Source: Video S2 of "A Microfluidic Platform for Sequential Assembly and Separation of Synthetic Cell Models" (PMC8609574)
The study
The authors build a PDMS chip that makes giant unilamellar vesicles (GUVs, cell-sized lipid bilayer capsules; no living cells) by octanol-assisted liposome assembly, then passes the mixture, alongside a washing solution, through a narrow pinched segment (20 µm wide) into a broadened section with five outlet channels.

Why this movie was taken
To test the purification unit with a small soluble molecule. The vesicles (DOPC:DOPG lipids) enclose HPTS, a water-soluble, membrane-impermeable green fluorescent dye; some free HPTS is also present in the solution outside them. Single panel, greyscale; brightness most likely reports HPTS, inside vesicles or free. Probably widefield fluorescence with a 10× air objective. The view is probably where the pinched segment opens into the broadened section, but nothing in the frames is labelled. Frame interval is not stated and no clock is printed. Scale bar 100 µm.

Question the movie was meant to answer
What paths do the dye-loaded vesicles and the free dye take through this part of the chip, and do the vesicles change on the way?

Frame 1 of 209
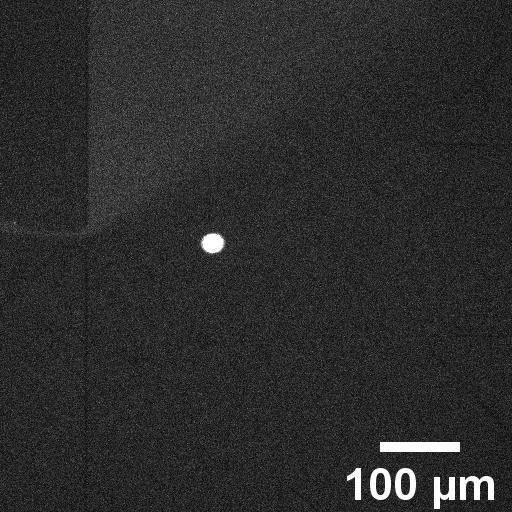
The system is a synthetic cell being washed by flow. Each GUV is a DOPC:DOPG bilayer around an aqueous core of HPTS, a charged dye that an intact membrane holds in, while leftover HPTS dissolved outside follows the fluid. In pinched-flow separation, the washing solution presses the sample against one wall. Dissolved dye can stay in that thin wall layer, but a vesicle's centre cannot come closer to the wall than about its own radius, so it rides streamlines nearer the wash. Where the channel broadens, the streamlines spread and this small offset becomes a large one. The movie tests whether vesicles part from free dye here, and whether they survive the squeeze with their contents.

Separation already appears to be under way. Free HPTS forms a thin line along one wall of the presumed pinch, then turns the corner and fans out along the adjoining side of the broad section, dimming with distance as it spreads and probably mixes by diffusion. One vesicle, about 25–30 µm across, lies outside that fan in nearly dye-free solution. It is far brighter than the free dye and trails no visible plume, so it retains concentrated HPTS, although saturation could hide a modest loss. It is wider than the 20 µm pinch, so it probably deformed to get through if it came that way. It is now nearly round, with a slight elongation that could be flow stretching or motion blur.

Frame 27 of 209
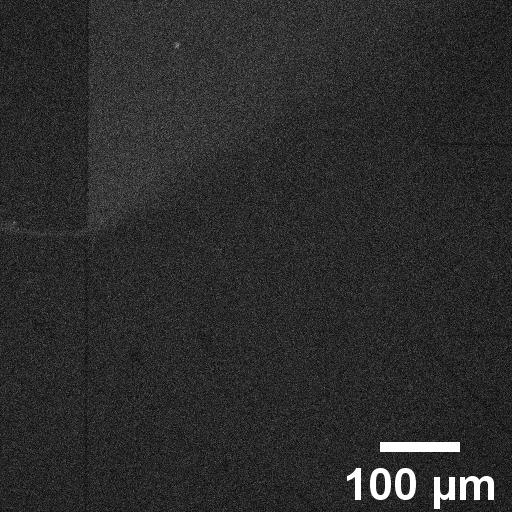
The flow carries the intact vesicle away from the free dye and into the middle outlet. The GUV slows from about 32 to 20 µm per frame as the channel broadens, veers slightly toward the dye side, then quickens to about 29 µm as it passes between the faintly outlined outlet dividers, and leaves the view by frame 18. The five-outlet design and the symmetry of the dividers identify this outlet as the central one. The edge of the HPTS fan bends away more steeply, toward the neighbouring outlet, so spreading streamlines appear to amplify the offset set upstream. The fan keeps its place and shape, showing a steady laminar boundary.

The vesicle's slight elongation fades as it slows and returns as it speeds up, while its width across the flow stays near 25 µm. Motion blur explains that better than stretching and recovery of the membrane. It trails no dye plume and shows no shrinkage, so nothing suggests rupture or gross leakage.

Faint particles only a few micrometres across appear inside the fan and sweep off with the free dye. They are probably small vesicles or lipid debris, and their path fits size sorting: small bodies can stay in the wall layer that excludes a large GUV's centre.

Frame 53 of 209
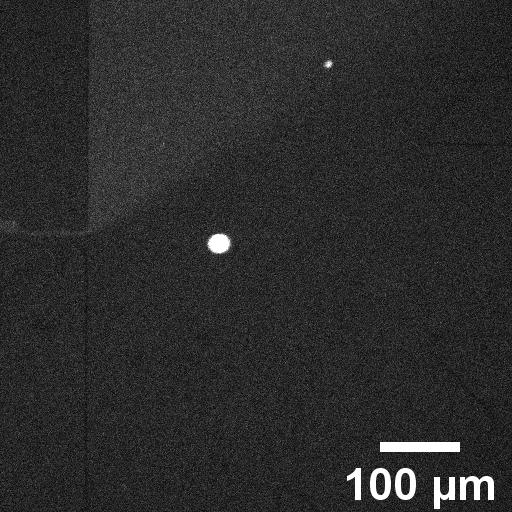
The pinch is now sorting vesicles by size as well as parting them from free dye. A GUV about 20 µm across the flow passes first (frames 32–39), on a path about 10 µm closer to the dye side than the larger GUV before it. A dimmer vesicle roughly 10 µm across then turns much more steeply along the diffuse margin of the HPTS fan, and a GUV of about 26 µm follows through nearly dye-free solution. This supports size sorting: a smaller radius lets a vesicle's centre lie closer to the pinch wall, and spreading streamlines turn that difference into separate paths. The 20 µm GUV enters the middle outlet, while the small vesicle heads toward the neighbouring outlet and may be washed less completely.

The 20 µm GUV never drops below about 47 µm per frame, more than twice the speed of its predecessor at the same distance. It may travel nearer mid-depth, or the flow may have surged briefly. It stays about 5 µm longer than wide even far downstream, probably because of blur at this speed.

The small vesicle's dimness does not mean it leaked, since in widefield a smaller vesicle offers less depth of dye. None of the three trails a plume, so their membranes probably remain intact, and the fan holds its position.

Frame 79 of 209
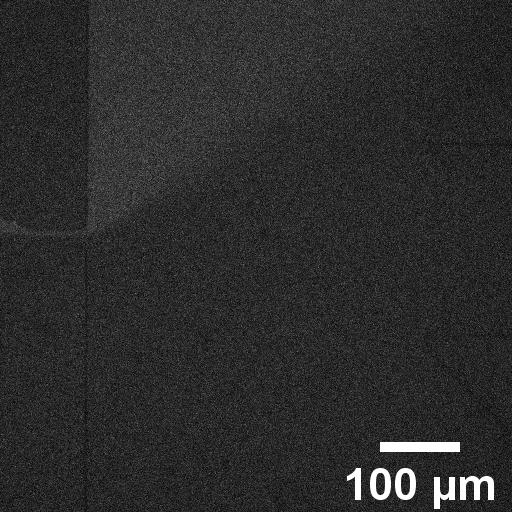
The flow finishes sorting this pair of vesicles by size, then carries on with only free dye. The roughly 10 µm vesicle keeps turning toward the dye side and leaves the view by frame 59, heading for the outlet beside the middle one, while the 26 µm GUV follows a flatter path into the middle outlet and is gone by frame 69. The distance between their paths grows from about 200 to 255 µm, so the spreading streamlines are still magnifying the size difference. Fainter particles just inside the small vesicle's path also travel with the dye, in line with size sorting.

The large GUV slows from about 31 to 21 µm per frame and then quickens to about 31 at the outlet entrance. Its slight elongation fades as it slows while its width stays near 25 µm, so reduced motion blur explains the rounding without any membrane relaxation.

With no vesicle left in view, the HPTS fan is unchanged, so it is fed by dissolved dye from upstream rather than by leakage from these vesicles here. The GUV leaves no dye in the washed region, so any loss is too small to see.

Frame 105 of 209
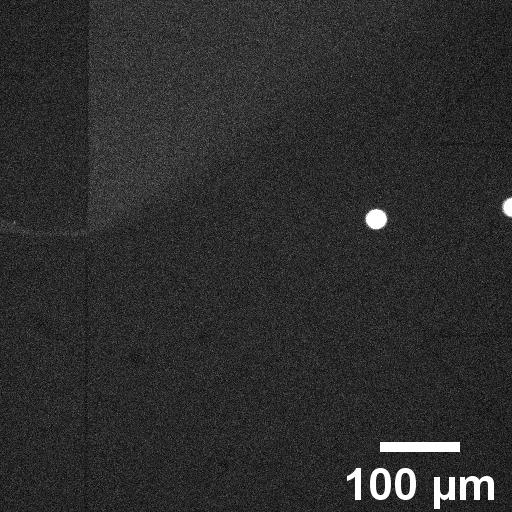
The pinch now shows that its sorting is reproducible: two GUVs of nearly the same size, each about 26 µm wide, emerge one after the other and follow almost the same path through nearly dye-free solution. Their tracks agree to within a few micrometres, as expected if radius sets where a vesicle leaves the pinch wall, and the leader is already in the middle outlet.

The trailing GUV is caught being squeezed in frame 94. It lies against the dye-side wall of the taper just before the pinch, and a dimmer streak runs from it along the pinch, filling most of the roughly 19 µm gap between the walls. The streak is probably the vesicle accelerating during the exposure, since the next frame shows it intact about 100 µm past the mouth. A vesicle wider than the pinch must narrow there, though blur hides its true shape.

The leading GUV slows from about 57 to 21 µm per frame as the channel widens. Its outline shortens from about 37 to 27 µm while its width stays at 25 µm. A vesicle rounding up at constant volume should widen, so most of this is motion blur and the squeeze seems to leave little lasting deformation.

Neither GUV visibly shrinks or sheds dye. The HPTS fan keeps its position, and faint particles again appear within it, supporting size sorting.

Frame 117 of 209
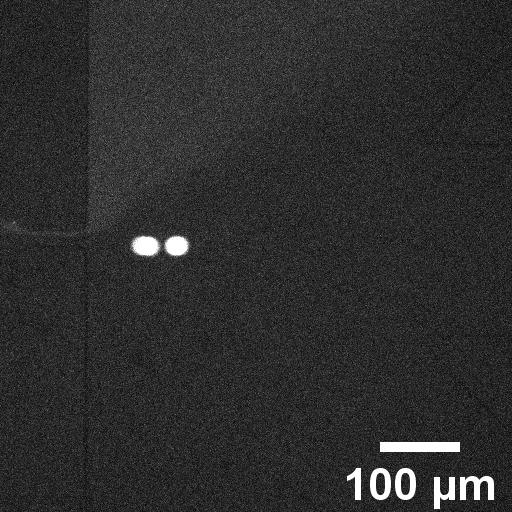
The flow clears one washed GUV into the middle outlet and delivers two more as a closely spaced pair. The departing GUV stays round, still veers gently toward the dye side, and speeds up from about 21 to 31 µm per frame as it passes the outlet dividers. Earlier GUVs quickened in the same place, so the flow probably accelerates as it narrows into the outlet; a pump fluctuation is less likely.

The new pair crosses the mouth within two frames, far faster than vesicles drift downstream, as expected where the same flow passes through a narrow section. The leader first appears as a streak reaching back into the pinch, most likely blur at this high speed. The GUVs share nearly one streamline and a 24–25 µm waist, supporting size-set paths. The trailing GUV, nearer the mouth, measures about 35 µm long and the leader 30 µm. Their equal waists suggest that faster motion blurs the trailing one more, rather than that it is more stretched.

A gap of about 7 µm separates them, with no sign of fusion or leakage. The adjacent HPTS margin may bend slightly toward the dye side, perhaps because the pair displaces fluid, but the change is near noise.

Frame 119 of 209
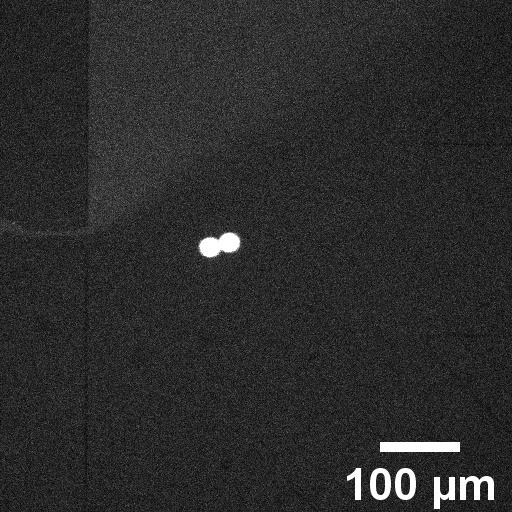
The slowing flow pushes the two GUVs together. The trailing vesicle comes out of faster fluid nearer the mouth and advances about 48 µm and then 32 µm per frame, against 36 and 29 µm for the leader. Their centres close from about 39 to 28 and then 25 µm, roughly one diameter, so the 7 µm gap disappears. The membranes probably touch, although overlap in projection could look the same.

As the gap closes, the pair's axis tilts by about 15°. The leader veers toward the dye side while the trailing GUV shifts slightly the other way. Local shear, mutual pushing or both could turn them.

Both vesicles become nearly round at about 26–28 µm as they slow, which fits membrane relaxation plus less motion blur. Two lobes with a clear notch remain, so there is no merging into one vesicle. Saturation would hide a small pore between them or exchange of dye. No HPTS plume escapes, so the contact causes no visible rupture.

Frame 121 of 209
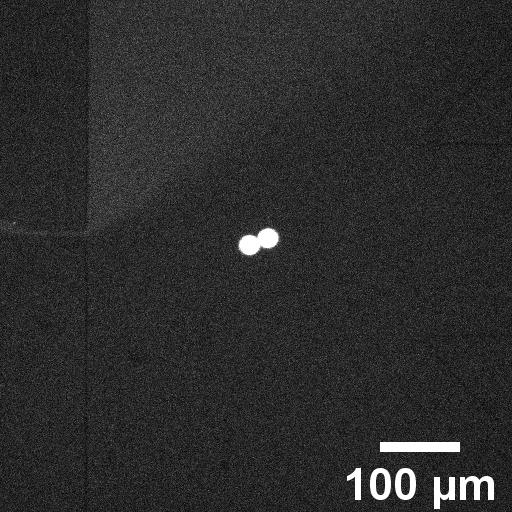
The two GUVs now travel as a doublet, no longer closing on each other. Their centres stay about 26 µm apart, roughly one diameter, while both advance about 25 and then 24 µm per frame. As the flow is still slowing slightly, a gentle push from behind probably keeps them together while their taut membranes resist further approach. Adhesion could also hold them, but negatively charged DOPG should oppose close contact, and two frames cannot separate these explanations.

The doublet keeps turning, its axis tilting from about 14° to 19°. Both vesicles now drift toward the dye side, the leader slightly faster (about 5 µm against 3 µm), so curving, diverging streamlines can explain the rotation without active pushing.

Each vesicle remains round and unchanged in size, and the notch between them persists, so they have not merged into one. The surrounding wash stays free of visible escaping HPTS, and the dye fan holds its position.

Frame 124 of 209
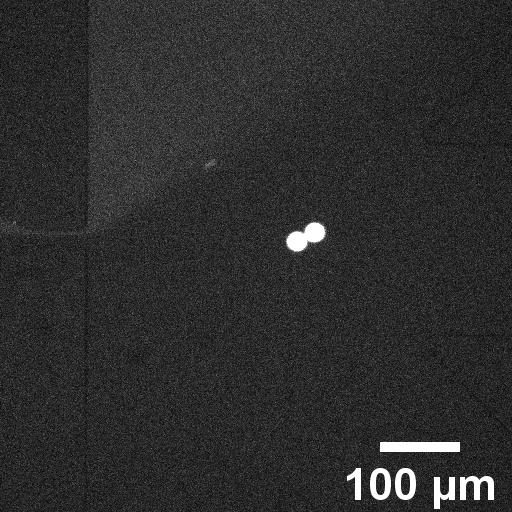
The slowing flow carries the two GUVs as a stable doublet while it sends a much smaller body along the margin of the free dye. The GUVs now advance about 20 µm per frame, down from 24, yet their centres stay about 25–26 µm apart. Their axis turns further, from about 20° to 27°, as the leader drifts about 8 µm toward the dye side and the trailing GUV about 5 µm. Diverging streamlines still explain this simply. The notch persists and no HPTS escapes, so they have not merged into one or visibly ruptured.

The faint body, probably a tiny vesicle or lipid debris, turns more steeply than the GUVs, as size sorting predicts. It nevertheless lies somewhat farther from the dye side than the larger, roughly 10 µm vesicle did earlier. Size therefore does not order the small bodies by itself; where each lay across the sample layer, or at what depth, may also matter. It travels about 85 µm between frames while its streak shortens from about 29 to 16 µm along its path, as expected for motion blur in slowing flow, which can also account for GUV elongation near the mouth.

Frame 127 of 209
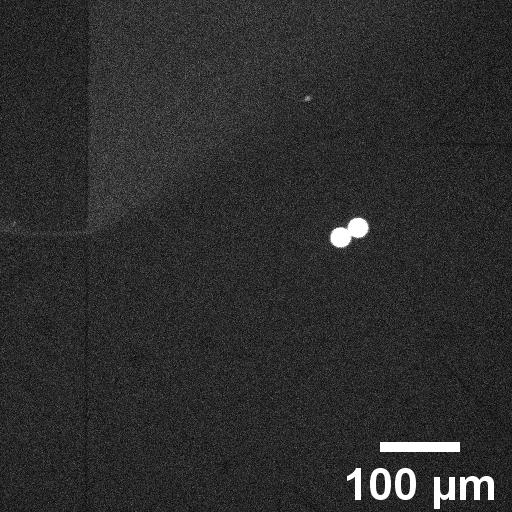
The doublet stops turning and travels as a stable pair. Its axis reaches about 29° by frame 125 and stays there, because both GUVs now drift toward the dye side at the same rate, about 1.5 µm per frame, while advancing a steady 18 µm. Flow around them has probably become nearly uniform, leaving little velocity difference to rotate, separate or compress them. Their centres remain about 25 µm apart and the notch persists, so light contact or weak adhesion both fit, but not merging into one vesicle. No HPTS plume appears.

The small body slows from about 58 to 40 µm per frame and shrinks from a streak to a nearly round spot, supporting motion blur. Its path flattens slightly but still diverges from the GUVs. At a similar distance downstream it moves about twice as fast as they do, so size sorting also leaves particles in flow of different speed. It may ride a faster stream or depth, while the GUVs may travel nearer the floor or ceiling, where drag slows them.

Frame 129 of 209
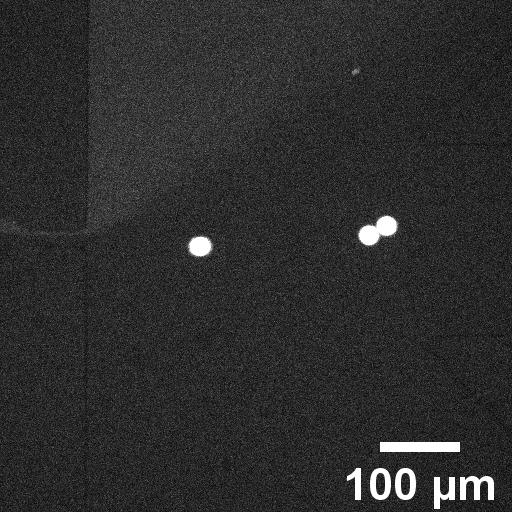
The pinch delivers another GUV, and the flow brakes it sharply as the channel broadens. Absent from view one frame and already past the mouth the next, it must have covered at least 200 µm between them (unless frames were skipped), then advances only about 49 µm. Its waist of about 25 µm matches the doublet's vesicles, and it too travels through nearly dye-free solution, as size-set sorting predicts.

The new GUV shortens from about 33 to 28 µm while its waist stays the same. Stretched at constant volume, it should widen as it rounds up, so less motion blur probably explains most of this change.

The doublet moves on at about 17 µm per frame with unchanged spacing and tilt, and remains unmerged. The newcomer closes on it from about 240 to 210 µm, repeating how slowing flow bunches vesicles. The small body slows from about 36 to 32 µm per frame and keeps diverging. No GUV sheds a visible HPTS plume.

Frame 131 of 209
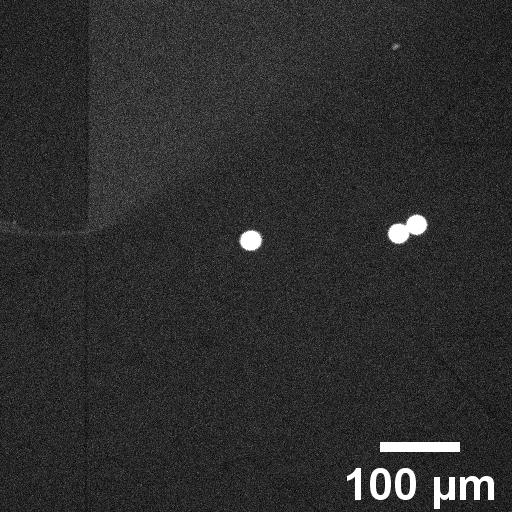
The flow bunches the vesicles less strongly as the newcomer reaches slower fluid. The new GUV advances about 35 and then 29 µm per frame, almost the same braking the trailing GUV of the pair showed, so the slowdown is probably set mainly by the widening channel. The doublet holds about 18.5 µm per frame, and the distance between them shrinks from about 210 to 195 and then 185 µm. Because closing slows as their speeds converge, contact probably depends on vesicles leaving the pinch close together, as the pair did. The newcomer may never catch up.

The newcomer also drifts about 7 µm toward the dye side and becomes nearly round, about 27 by 26 µm, as expected with fading blur. The doublet's spacing and notch persist, its tilt changing too little to interpret. The small body still outpaces it at about 30 µm per frame and moves from about 195 to 225 µm away, so size sorting continues. No GUV releases visible HPTS, and the fan stays put.

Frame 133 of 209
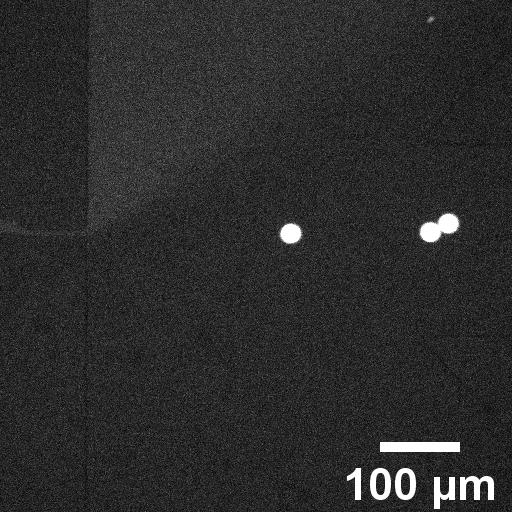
The flow carries the newcomer into the slower region while the doublet ahead begins to pick up speed, so the vesicles now bunch only weakly. The newcomer falls from about 26 to 24 µm per frame as the doublet rises to about 20. The distance between them shrinks from about 183 to 177 and then 173 µm, which makes contact within view unlikely. The doublet is now passing the dividers of the middle outlet, where earlier GUVs also sped up. With the newcomer still slowing upstream, a local quickening of flow into the outlet explains this better than a pump fluctuation, though the rise is small.

The newcomer drifts about 4 µm per frame toward the dye side and is round at about 26 µm. The doublet barely drifts and keeps its spacing, tilt and notch, so it remains unmerged. The small body still travels faster, at about 27 µm per frame, and is now about 255 µm from the doublet, heading for the neighbouring outlet.

The free HPTS line in the pinch and the fan keep their usual brightness within frame-to-frame noise. No vesicle sheds a plume.

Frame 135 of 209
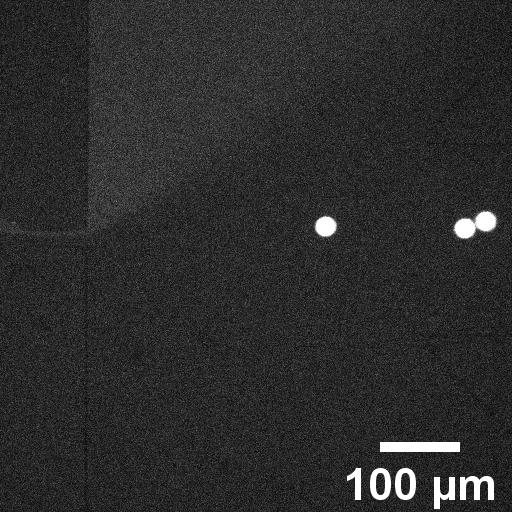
The quickening flow downstream begins to pull the doublet apart, while the follower stops gaining on it. In the last frame the leader advances about 25 µm against 22 µm for its partner, so their centres move from about 25 to 27–28 µm apart, just over one diameter. The notch deepens to a thin bridge or touching edges. This further weakens the case for merging, and any adhesion is probably weak, though one frame of separation cannot prove a clean break. The pair's axis swings back from about 26° to 18°, because flow speeds up along its length as it enters the middle outlet and the trailing GUV now drifts more toward the dye side.

The follower advances about 22 µm per frame, matching the trailing GUV, and stays about 173 µm behind it, so bunching has stalled. The small body has left the view on its separate path.

Free HPTS along the pinch wall and in the fan is unchanged within noise, so the sample stream is steady. All three GUVs stay round, without visible leakage.

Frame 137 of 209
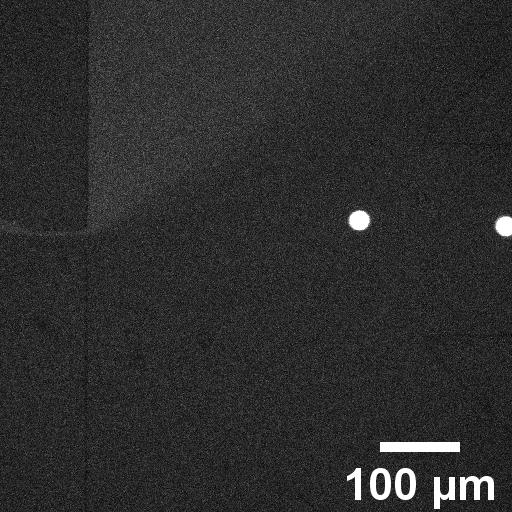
The quickening flow now turns the doublet into line with its travel without pulling it further apart. Both GUVs advance about 25–26 µm in the next frame and their centres stay about 26–27 µm apart, still joined by a narrow bridge or touching edges. The slight separation I read as the start of parting was therefore probably too small to count. The axis swings from about 18° to 6° as the trailing GUV moves about 3–4 µm toward the dye side and the leader about 2 µm away from it. The pair now lies past the dividers, inside the middle outlet, where streamlines converging into a straight channel and flow that stretches along its length would both tend to align it.

The leader then leaves the view, so later separation cannot be judged. The follower still travels about 21 µm per frame and falls behind, from about 174 to 183 µm, so bunching has reversed. It keeps drifting about 4 µm per frame toward the dye side. Both visible GUVs stay intact, without an HPTS plume, and the fan is unchanged.

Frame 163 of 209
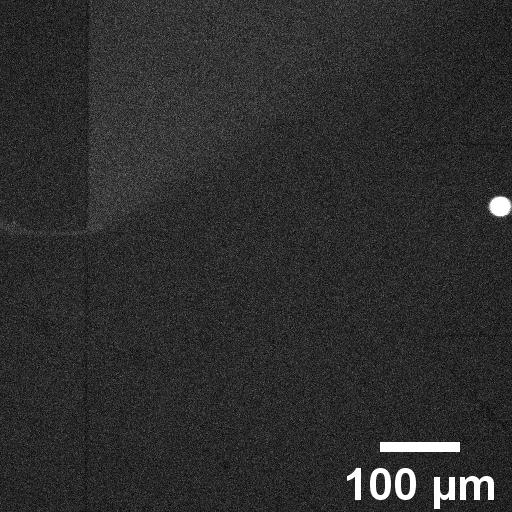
The pinch delivers one more GUV, which repeats its predecessor's journey closely. The earlier follower enters the middle outlet and leaves the view, and by frame 146 a new vesicle of similar size, about 26–27 µm once round, appears beyond the mouth. Where both can be compared, their paths agree to within a few micrometres, again fitting size-set sorting.

The new GUV slows from about 54 to 20 µm per frame, then quickens to about 30 µm as it passes the outlet dividers. Vesicles arriving at different times speed up in the same region, so the flow accelerates into the outlet; a pump fluctuation is now unlikely.

In the outlet this single GUV lies about 25 µm closer to the dye side than the doublet's trailing vesicle did, and the follower, which shared the view with the doublet, had taken the single-GUV path. Neither size nor a change in the flow therefore explains the difference well, so travelling as a touching pair probably shifted the doublet's path. The pair was also slower, about 18 µm per frame at its slowest.

The GUV's outline, at first about 36 by 25 µm, becomes nearly round as it slows. Its width hardly changes, so blur accounts for most of this. It sheds no visible HPTS, and the fan holds steady.

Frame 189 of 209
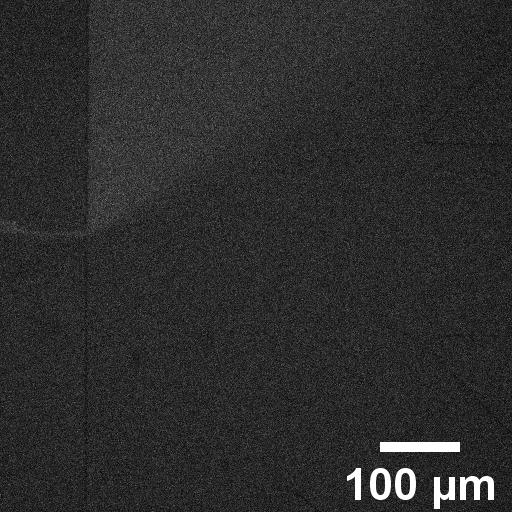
The chip keeps parting free HPTS from the wash while no large GUV is passing through. The last vesicle leaves by frame 167, and no other is seen up to frame 189. Most large GUVs take about 17 frames to cross this view and the fastest took 8, so one is unlikely to have been missed, though a faint, fast small body could have been. GUVs therefore reach the pinch irregularly, whereas dissolved dye arrives continuously.

The fan keeps its position and brightness within noise, and the thin HPTS line still feeds it along the pinch wall. Stopped flow would let this small dye diffuse across the margin, so the stable margin suggests that sample and wash are still replacing the fluid at a nearly constant ratio. Without a vesicle as a tracer, however, speed cannot be measured. The fan's margin points into the outlet beside the middle one, and no dye is detectable in the middle outlet that the GUVs take.

The departed GUV's route stays as dark as the surrounding wash, so it left no visible HPTS behind. Gradual leakage could still be carried away or be too dilute to detect.

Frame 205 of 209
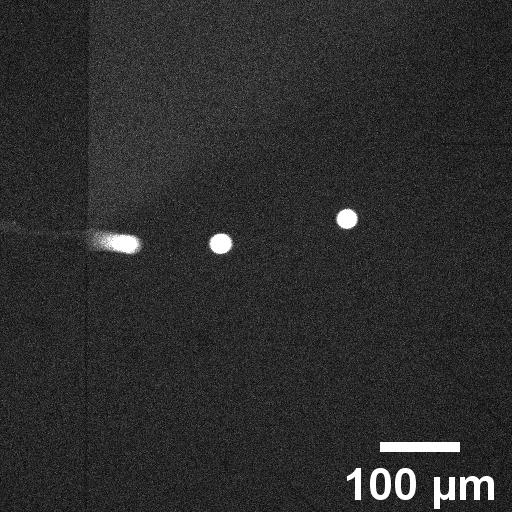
The pinch resumes vesicle delivery, first with one GUV and then with two more in quick succession, so the lull was only a gap in an irregular supply. The first is past the mouth by frame 197 and slows from about 54 to 22 µm per frame while drifting toward the dye side, repeating the earlier braking. All three are about 25–28 µm across the flow and start on similar paths in nearly dye-free wash, as size-set sorting predicts.

The newest GUV has a bright front and a dimmer tail reaching back to the mouth, about 65 µm in all. The tail keeps nearly the vesicle's width, so it is most likely blur as the GUV brakes sharply during the exposure; leaked HPTS or stretching cannot be excluded from one frame. The two GUVs ahead are round and trail no plume.

The fan's near corner looks slightly fainter in this frame, at the edge of what noise allows, while the HPTS line is within its usual range. A GUV just squeezed through the pinch may have briefly displaced the wall layer of dye, but this needs further frames.

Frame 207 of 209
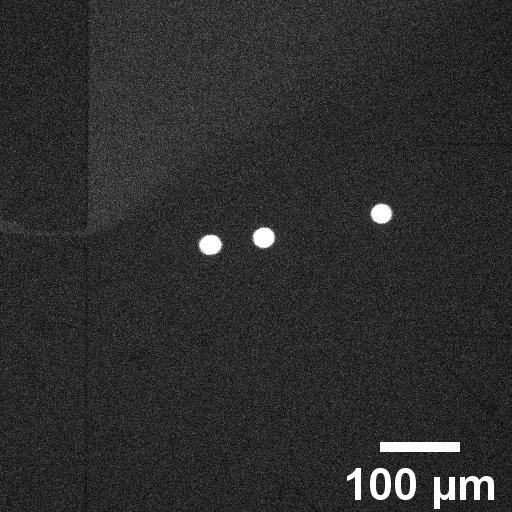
The newest GUV leaves the pinch intact and brakes in the widening flow, which bunches it toward the vesicle ahead. It advances about 66–75 and then 40 µm per frame, while the middle GUV covers about 29 and 26 and the leader a steady 22. The distance between the rear two falls from about 120 to 81 and then 68 µm. Closing is already weakening, so contact seems unlikely. Where their tracks overlap, those two GUVs follow nearly the same path, as their similar widths predict.

The dim tail has disappeared and no HPTS plume follows the GUV, so motion blur now explains it much better than leakage. The vesicle is about 29 by 25 µm and becomes rounder as it slows, as fading blur predicts.

The fan's near corner is back to its usual brightness by frame 207. Taken together, earlier arrivals show a similar slight dip in the frame when a GUV first appears past the mouth, gone a frame later. A passing GUV therefore probably obstructs or displaces the thin dye layer for a moment, although the effect is too small to trust for any single vesicle.

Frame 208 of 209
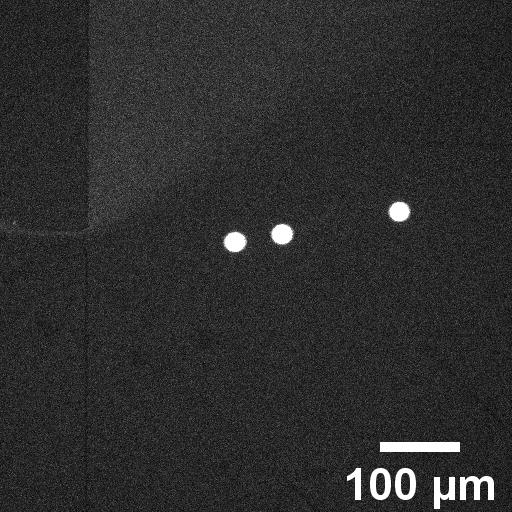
The widening flow keeps braking the newest GUV, so its approach to the vesicle ahead is fading. It advances about 31 µm in this frame, down from 40, while the middle GUV and leader now move at nearly the same speed, about 23 and 22 µm. The rear pair's centres close only from about 68 to 60 µm, leaving some 33 µm of fluid between the membranes, and the front pair stays about 150 µm apart. All three drift about 3–4 µm toward the dye side, through nearly dye-free wash. The rear GUV is about 29 by 26 µm, still slightly elongated, and none sheds visible HPTS.

Upstream, the HPTS line along the pinch wall keeps its usual brightness and position with no GUV at the mouth, so the dye layer is intact between vesicles. The bright speck on the dye-side wall just before the pinch has stayed in the same place since the first frame, so it is debris or a vesicle stuck to the wall rather than one passing through.

